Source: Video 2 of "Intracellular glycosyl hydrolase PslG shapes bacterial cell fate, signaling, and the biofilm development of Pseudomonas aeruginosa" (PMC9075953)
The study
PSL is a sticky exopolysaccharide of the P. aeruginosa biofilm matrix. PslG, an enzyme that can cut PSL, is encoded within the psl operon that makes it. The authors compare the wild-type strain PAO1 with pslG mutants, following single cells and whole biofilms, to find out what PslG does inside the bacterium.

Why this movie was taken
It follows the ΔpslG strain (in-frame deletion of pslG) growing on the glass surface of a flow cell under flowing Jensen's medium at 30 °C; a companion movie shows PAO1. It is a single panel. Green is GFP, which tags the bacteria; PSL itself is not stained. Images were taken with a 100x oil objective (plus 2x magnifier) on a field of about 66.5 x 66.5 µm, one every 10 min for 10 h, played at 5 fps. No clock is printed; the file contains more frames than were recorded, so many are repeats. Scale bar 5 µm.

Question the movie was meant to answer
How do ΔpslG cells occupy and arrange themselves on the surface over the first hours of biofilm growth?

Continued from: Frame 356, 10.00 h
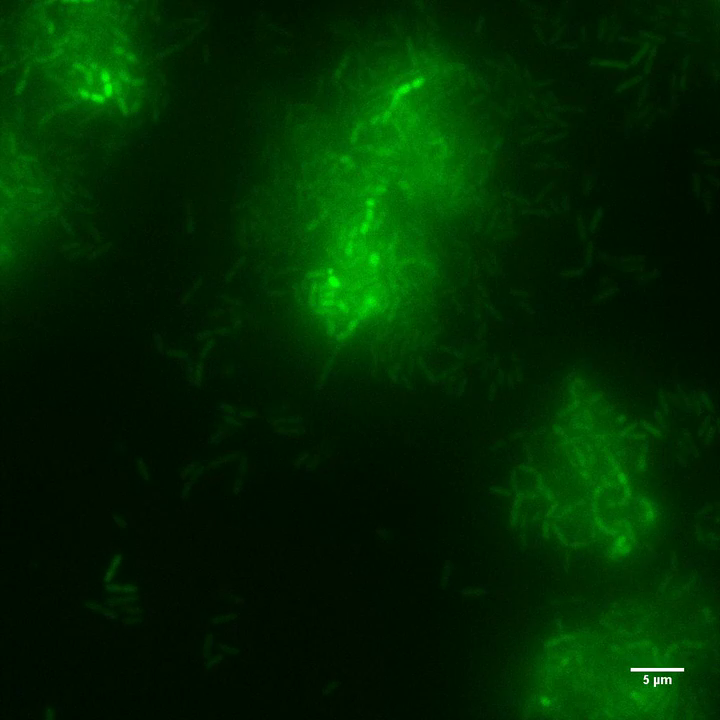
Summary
ΔpslG cells build this biofilm mainly by dividing without dispersing. About fifteen scattered founders hold the glass at 0 h. Firmly attached ones first divide by about 0.9-1.3 h, and their daughters stay end to end, forming bent chains by 2.5 h. With later cycles of about an hour or a little less, elongation probably buckles these chains: loops and zigzags appear by 3.9 h, neighbouring families have joined by 5.2 h, and rods pack side by side and partly overlap by 6.3 h. From about 7 h the families thicken into microcolonies, probably growing upward, while edge chains keep curling through 10 h.

Retention is incomplete. Weakly held founders pivot and leave early, several of the brightest cells vanish between 6.3 and 7.7 h, and a branched chain in open glass breaks up by 8.0 h. From about 6 h, dim cells multiply in open glass through settlement, shedding or division. Uncut PSL between daughters is a plausible linker, but GFP shows only cell bodies, and one study found that deleting pslG cut PSL by up to 80% (PMC6813494), so amount and cutting may both matter. Overlap, saturation, and field-wide brightness steps at about 6.3 h (up) and 8.8 h (down) make late cell counts and biomass unreliable.

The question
ΔpslG cells occupy the surface unevenly. A few anchored lineages expand as local clusters of end-to-end chains, loops and, later, stacked rods, while much of the glass stays sparsely covered. The frame at 2.51 h shows bent sister chains, 6.28 h shows folded families separated by nearly bare glass, and 8.76-10.00 h shows microcolonies with looping edges and scattered dim cells.

The companion PAO1 movie gives the contrast: sisters are often visibly apart 10-20 min after division, cells move or leave, and the surface stays sparse until about 6-7 h, then fills almost evenly. Near 9.3 h, cells occupy about 96% of 3-µm squares in PAO1 but about half in ΔpslG. The pattern therefore goes with the strain in these two example movies; replicates, a complemented strain, and PSL and membrane staining are still needed to tie it to PslG and to separate delayed daughter release from incomplete division.

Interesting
1. Sister linkage and surface anchorage seem separable. An upended cell in the lower-right family stayed tethered and lay down by 4.0 h, and the arms of the branched chain swung widely between 6.5 and 7.8 h yet stayed in contact, before the chain parted at 8.0 h. Different structures may hold cells to sisters and to glass. Confidence is moderate; raising the flow stepwise, with pili or flagellar mutants and PSL staining, would test this.

2. Cells differ strongly in GFP. Family cells brighten between 2.5 and 6.3 h, yet in-plane outliers remain dim. This could reflect different lineages, growth rates or GFP content. Confidence is moderate for the difference and low for the cause; lineage tracking with a second, constitutive reporter and controlled exposure would help.

3. The brightest, thickest cells tend to disappear abruptly while dimmer neighbours stay: the upper-left hook (rounded at 6.5 h, a faint outline at 6.7 h), the core's round-tipped lead cell (a faint outline at 7.5 h) and the bright rod of the lower-right family (gone by 7.7 h). Rounding followed by an outline in place resembles explosive lysis (PMC4834629), but detachment that exposes dimmer cells beneath could look similar. Confidence is low; membrane and DNA dyes with seconds-scale imaging and z-stacks would distinguish these.

